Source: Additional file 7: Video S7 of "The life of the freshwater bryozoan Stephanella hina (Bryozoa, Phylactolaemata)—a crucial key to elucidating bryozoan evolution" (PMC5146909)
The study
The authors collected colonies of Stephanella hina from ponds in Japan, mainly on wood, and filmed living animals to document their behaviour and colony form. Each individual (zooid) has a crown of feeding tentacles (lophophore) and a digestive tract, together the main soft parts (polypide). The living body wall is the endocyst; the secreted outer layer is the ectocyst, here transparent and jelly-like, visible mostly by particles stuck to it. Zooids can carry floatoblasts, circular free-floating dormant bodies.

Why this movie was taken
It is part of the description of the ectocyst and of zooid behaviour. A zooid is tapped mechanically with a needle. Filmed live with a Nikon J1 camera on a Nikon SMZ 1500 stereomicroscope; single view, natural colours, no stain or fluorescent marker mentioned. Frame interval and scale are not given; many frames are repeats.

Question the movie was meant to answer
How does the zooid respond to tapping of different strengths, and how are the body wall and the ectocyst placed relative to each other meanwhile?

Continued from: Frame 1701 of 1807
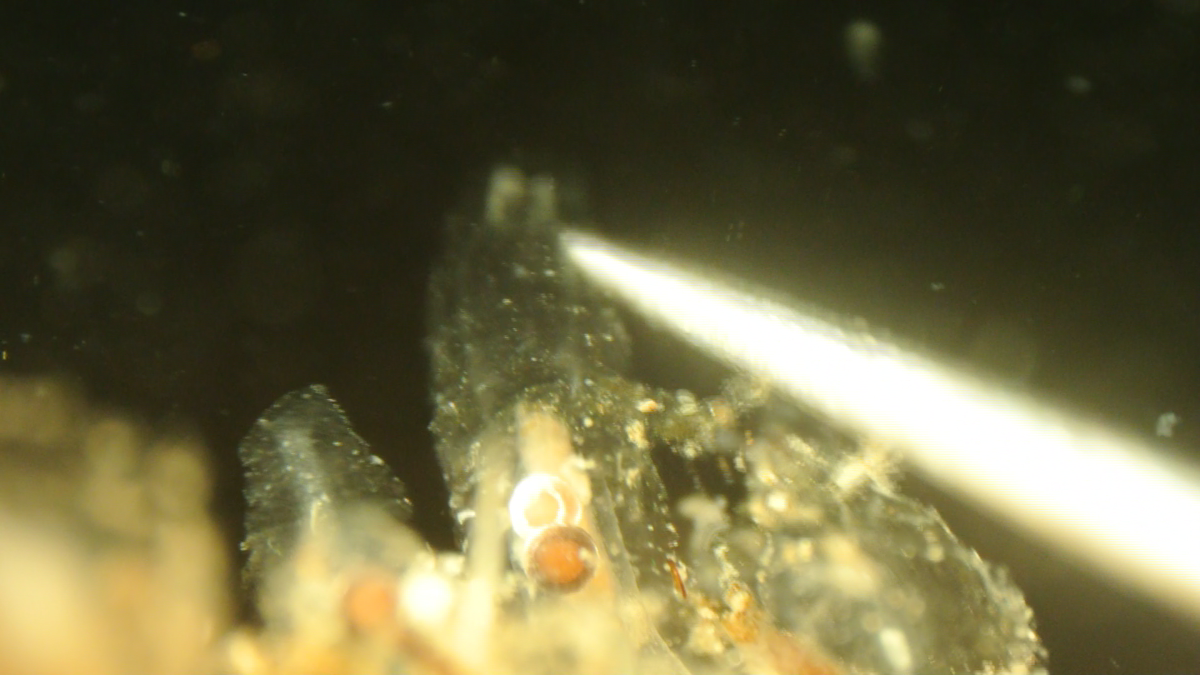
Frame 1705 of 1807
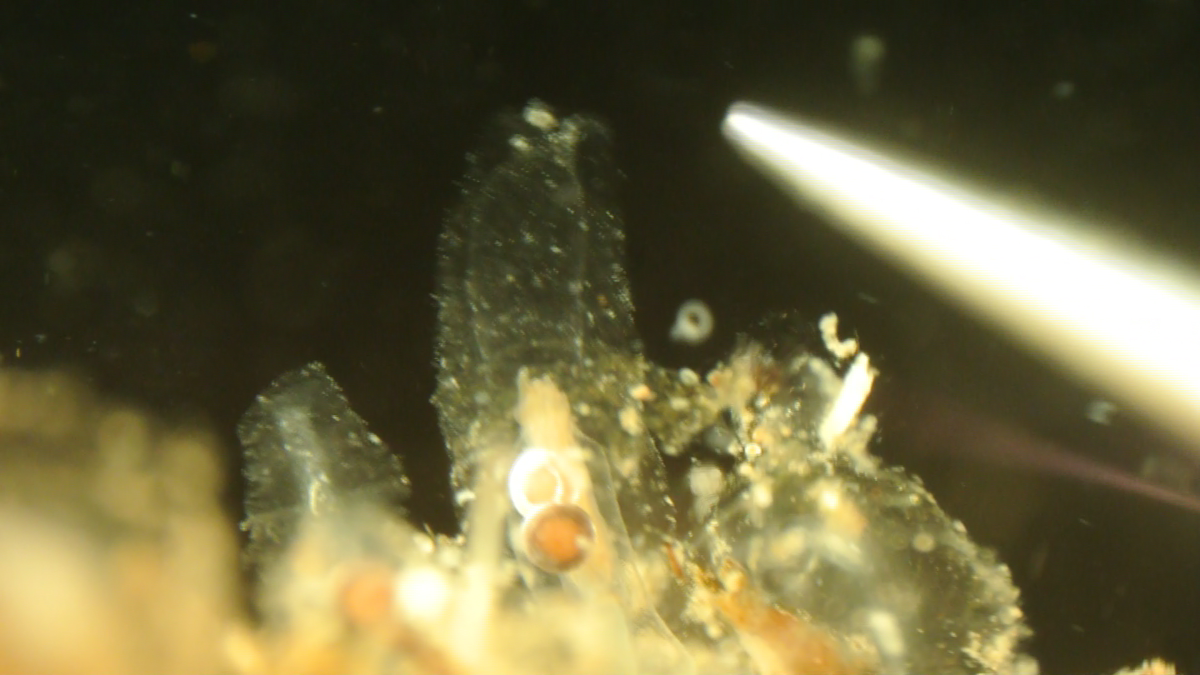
The zooid's outer tube springs upright within a few frames of the needle lifting away, while its polypide stays deeply retracted. The ectocyst's apex rises well beyond the small upward shift of the whole colony, so the tube itself had been bent and pressed down. Such fast recovery with no polypide in its upper part is probably elastic recoil of the jelly. The floatoblasts rise only about as much as the neighbouring sleeve, and the tentacle bundle keeps nearly the same length above them. That is passive return, with no sign of eversion.

The paired inner outline reappears as the tube straightens, again running inside the particle-marked flanks and converging toward the apex. Inner and outer outlines recoil together after sideways bending, as layers of one jelly sleeve would. The living wall takes no visible part in this: where it can be seen, beside the floatoblasts, it moves only with the colony, and the polypide stays folded far below the opening.

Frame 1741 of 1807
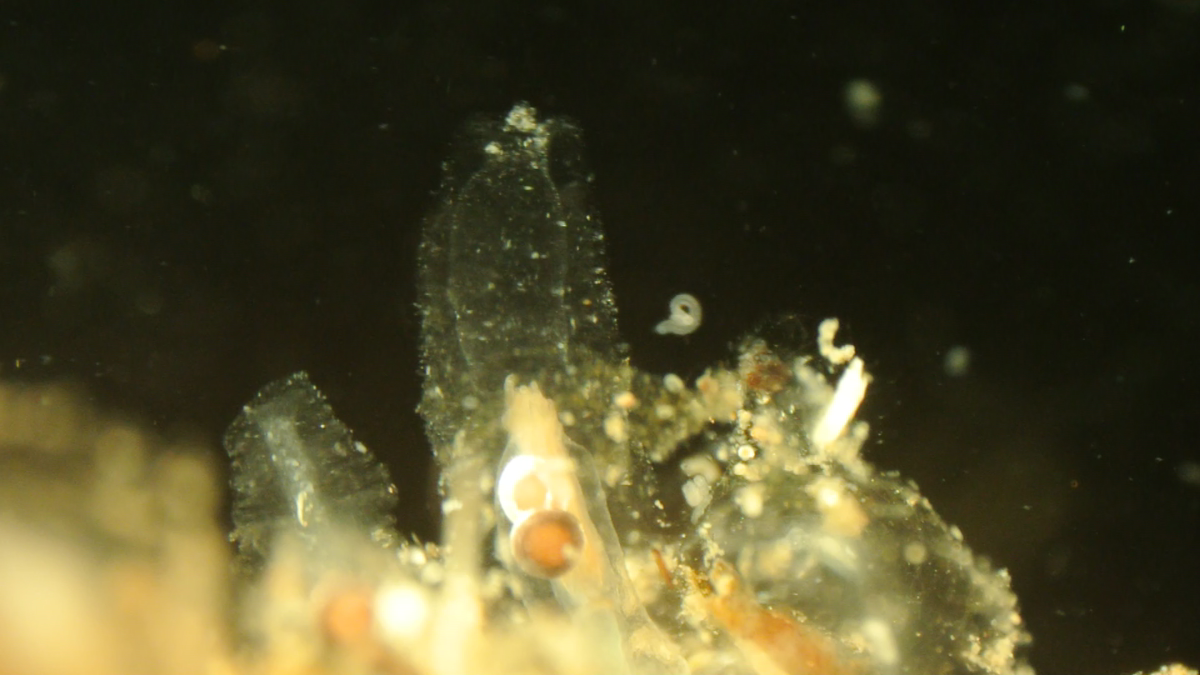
The zooid keeps its polypide deeply retracted after the needle has gone, with no more of the tentacle bundle showing above the floatoblasts. As the needle swings away, a brief jolt shakes the whole colony sideways, but ectocyst and floatoblasts settle back together, with no further withdrawal. Lasting retraction without contact fits muscles still shortened or coelomic pressure not yet rebuilt; this quiet interval is probably too short to judge recovery.

The steadier view shows the inner outline widening above the bundle and narrowing to a neck near the apex, well inside the particle-marked flank. A second smooth outline curves past the bundle's base and floatoblasts, hugging the soft parts more closely; it follows the same course beside the floatoblasts as the endocyst did when the zooid was extended. The living wall has therefore probably drawn down with the polypide, and the upper outline is the inner layer of the ectocyst around the vacated channel. The endocyst thus appears to slide lengthwise within a stationary ectocyst, although its upper end cannot be traced with certainty beside the bundle.

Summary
The zooid feeds by everting its polypide, probably through body-wall muscles pressurising the coelom, and protects it by pulling it in, probably with retractor muscles. The lophophore stays out through needle contact, including a tug on its tentacles before frame 221, until the needle drags the whole crown sideways (frame 401). Between frames 409 and 417 the tentacles become a closed bundle inside the ectocyst. The polypide then slowly re-emerges, clearly by frame 841 and further by 1061, still closed and despite further tapping. It retracts again in steps by frame 1281, sinks deeper by frame 1501, and remains down after the needle has left (frame 1741). Withdrawal takes about eight frames and the return several hundred, as expected for direct muscle pull opposed by pressure-driven eversion. The ectocyst bends, recoils and keeps nearly its full height throughout. The floatoblasts drop with each withdrawal; the lower one regains its starting depth on re-eversion, and during the second withdrawal both rise again as the polypide slides past them.

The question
The movie answers most of this. Touches and tentacle tugs did not trigger retraction (frames 181–365), nor did jolts that shook the whole zooid (around 1045). Both withdrawals, and the largest later step, followed strokes that dragged the zooid or its tube bodily (409–417, 1185–1189, 1317–1333). This supports a graded response, but force was not measured, weaker drags went unanswered near frames 945 and 1030, and accumulated stimulation could also explain the depth.

Endocyst and ectocyst are clearly separate beside the gut in frames 1 and 1061. A fine line inside the ectocyst flank keeps the same depth whether the polypide is out or in, so it is probably an ectocyst layer. When the polypide is down, the smooth body wall is seen only at floatoblast level (frames 1501, 1741), under an empty standing sleeve. The endocyst therefore probably slides down within a stationary ectocyst. This fits sections showing little contact between the two (PMC7654017) and companion footage, in which the trunk of a zooid stripped of its ectocyst shortens on retraction.

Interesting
1. The ectocyst stands and springs back with no polypide, and probably no endocyst, in its upper part (frames 1701–1741). The jelly may be self-supporting, keeping a ready channel for re-eversion. Confidence is moderate, because the upper end of the endocyst is not traced. Indenting empty sleeves, and labelling living wall with a membrane dye, would test this.

2. A particle clump beside the extended crown in frames 1 and 1061 seems to lie centrally over the apex in frame 1741, at similar height above the colony. The ectocyst margin may close behind the polypide. Confidence is low to moderate, since particles also shift; tracking beads on the rim would test it.

3. The two floatoblasts move closer at the first withdrawal, from about one diameter between centres to about three quarters, and stay so after the polypide re-emerges. They also rise while the polypide is still sinking. The funiculus that carries them lacks detectable muscle and loops when the polypide is in (PMC7654017), so they may simply be shifted by gut and fluid, or be lying loose in the coelom. Confidence is low, because viewing angle could alter apparent spacing; side-on imaging and sectioning of the funiculus would show whether they remain attached.

